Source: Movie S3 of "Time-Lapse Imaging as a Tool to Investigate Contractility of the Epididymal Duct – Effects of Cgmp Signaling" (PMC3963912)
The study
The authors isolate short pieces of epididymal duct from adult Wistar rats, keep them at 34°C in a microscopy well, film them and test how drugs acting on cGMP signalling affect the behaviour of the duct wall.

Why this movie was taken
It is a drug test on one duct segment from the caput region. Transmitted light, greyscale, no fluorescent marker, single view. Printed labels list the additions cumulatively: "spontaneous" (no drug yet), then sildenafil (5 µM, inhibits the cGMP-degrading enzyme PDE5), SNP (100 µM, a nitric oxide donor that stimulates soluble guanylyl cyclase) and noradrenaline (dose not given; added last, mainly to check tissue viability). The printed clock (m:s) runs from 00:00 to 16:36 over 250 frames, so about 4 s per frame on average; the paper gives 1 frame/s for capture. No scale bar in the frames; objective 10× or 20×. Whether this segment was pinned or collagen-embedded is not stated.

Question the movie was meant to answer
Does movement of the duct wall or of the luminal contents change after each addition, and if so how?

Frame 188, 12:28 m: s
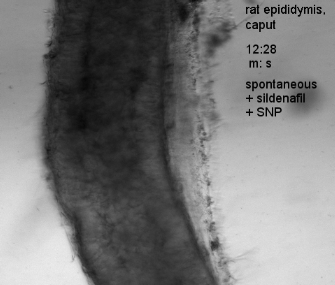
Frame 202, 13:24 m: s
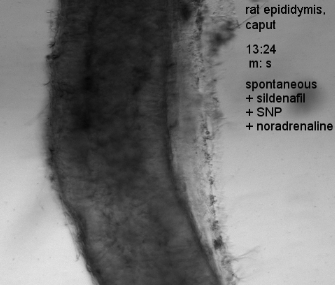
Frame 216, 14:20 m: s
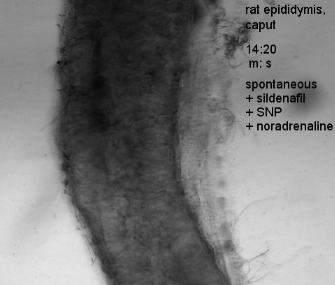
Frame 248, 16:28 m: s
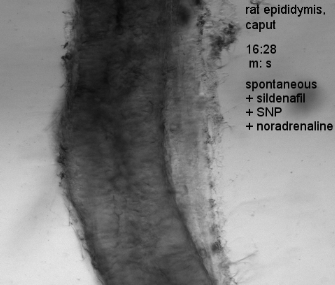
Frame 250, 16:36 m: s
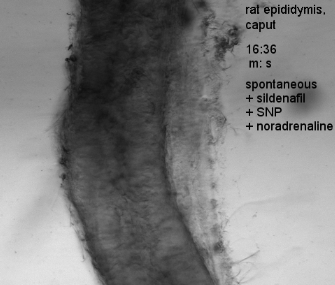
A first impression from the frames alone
Noradrenaline appears to close the lumen more than it narrows the outside of the duct. Seen: before noradrenaline the dark core spans much of the tube. By 15:36 to 16:36 the pale cross-striated bands on both sides reach further inward and the dark contents are reduced to a narrow central column. Established: squeezing a tube whose lining keeps its volume thickens the lining and shrinks the lumen disproportionately. Inference: outer diameter, the usual readout, could seriously underestimate how much sperm and fluid are expelled, and tall epithelium would amplify a modest muscle shortening. Roll or refocusing could also make the striated band look wider.

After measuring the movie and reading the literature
Noradrenaline shrinks one duct's channel more than its outside
In one of the two filmed ducts given noradrenaline, the outside narrowed by about 11-13% while the inner channel appeared to narrow by 33-41% as the lining bulged inward, but the image also lost some focus during the strongest part of the change.

The epididymal duct is a muscle sleeve round a tall epithelium and a sperm-filled lumen. The first reader thought noradrenaline closed the lumen more than it narrowed the outside. In this one duct the pixels show that, although the lumen narrows and does not close.

The test that would settle the cause could not be made. During the strongest narrowing the image is in a slightly different focus: none of 22 late frames matches the baseline sharpness of a marker beside the wall. There is also no vehicle control.

Under sildenafil and SNP the duct is nearly still. After the noradrenaline label it beats again and narrows at five of five levels. In the middle stretch outer width falls from 121 to 105 px and the inner width from 74 to 44; in the lower stretch 123 to 109 and 65 to 44. The outside loses 11-13%, the inside 33-41%. In 22 of 22 late frames the inside has lost the larger fraction, in both stretches.

The simple cause is a muscle ring squeezing tissue of fixed volume. That predicts 44 px for the middle lumen, against 43 tracked and 66 if narrowing were proportional. The lower stretch fits poorly: the model predicts 20-30 px and 47 was found.

A focus shift is the main rival because an off-centre plane through a fixed tube gives the same arithmetic. Against it, left wall debris stays sharp and comes about 15 px closer to the opposite wall, and right-band thickness follows outer width (r -0.87) and not blur (r -0.03). For it, summed band thickness does correlate with blur. In the 12 focus-matched frames just after noradrenaline the effect is small: middle outside -3%, inside -10%; lower -5% and -7%, nearly proportional. Four contracted frames in matched focus reach 60-63 px in the middle, as volume conservation would roughly predict, but in the lower stretch three of four are near proportional.

The one other noradrenaline movie does not repeat it: S4 keeps its outer width at five of five levels. Fig 4 shows another duct with larger beats and no evident tonic narrowing by eye.

The paper plots this duct in Fig 3C, where narrowing is visible, but reports only resumed contraction and gives no diameters. The mechanics is known elsewhere, for example in umbilical artery, and adrenergic squeeze has been imaged in vas deferens. Greater sperm expulsion was not measured. This is a modest, probably real, single case of known geometry.

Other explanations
1. Focus or height shift (about 20% as the main cause of the extra inner narrowing). An off-centre plane through an unchanged round tube keeps R^2 - r^2 constant, so it mimics the signature (my geometry); 61 to 53 px would need a shift of about 30 px, roughly 45 um on a rough scale from Fig 3C. For: the right-side marker blurs from frame 216, when most of the change occurs, 0 of 22 late frames are matched, and eR+eL correlates with blur; the right epithelium sharpens. Against: left wall debris stays sharp (8.8 to 12.2; 6.3 to 7.2) and rides with the edge, left edge slope is unchanged mid (15.6 to 15.7), eR does not follow blur, and inner narrowing already exceeds outer in matched-focus mid frames.
2. Roll of a non-round tube (about 5%). Mid bands widen on both sides and row-152 edge debris keeps its distance from the left edge, 7.4 to 7.1 px. In the low stretch only the right band clearly widens against the SNP baseline, so roll is less excluded there.
3. Dark contents washed out, no wall change (about 5% alone). Contents do move; the wider striated zone on the right argues against it.
4. Lamp or display change: not supported at the NA step, background flat.

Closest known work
Nearest: PMC3963912 (source, opened) plots this duct in Fig 3C and names inner diameter as a possible clue, unmeasured. What is left as new is only the paired outer and inner measurement and its fit to wall-volume conservation, in one duct.
PMC13578819 (opened, passages): mouse vas deferens, phenylephrine squeezes the duct and moves sperm, lumen and epithelium imaged in 3D; same adrenergic squeeze, different organ and species, and the main lumen result is opening of a collapsed segment.
PMC7529456 (opened, passages): umbilical artery, outer muscle drives an inner layer inward to occlude the lumen, with incompressible modelling; same mechanics, different organ, adds buckling.
PMC3765674 (opened): same group, frequency and sperm movement only.
PMC7292900 (opened, one passage): airway model, not a direct match.
PMC4989902, PMC6483936: search results only, not opened.
No paper was found measuring lining thickness against outer width in living epididymal duct, within eight openly licensed searches.

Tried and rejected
Focus-matched late comparison: impossible, 0 of 22 frames qualify; only 2 of 13 in 216-228 do, and those two (217, 219) show weak narrowing (mid D 118, d 65). First left-edge tracker hit its limit, replaced. Rows 100-120 not used, dark left wall. Debris at row 178 dropped, template jumped. S1/S2 per-beat thickening: slopes 0.02, 0.07, 0.17, -0.19, no conclusion. S4 inner edge: dominated by moving dark contents.

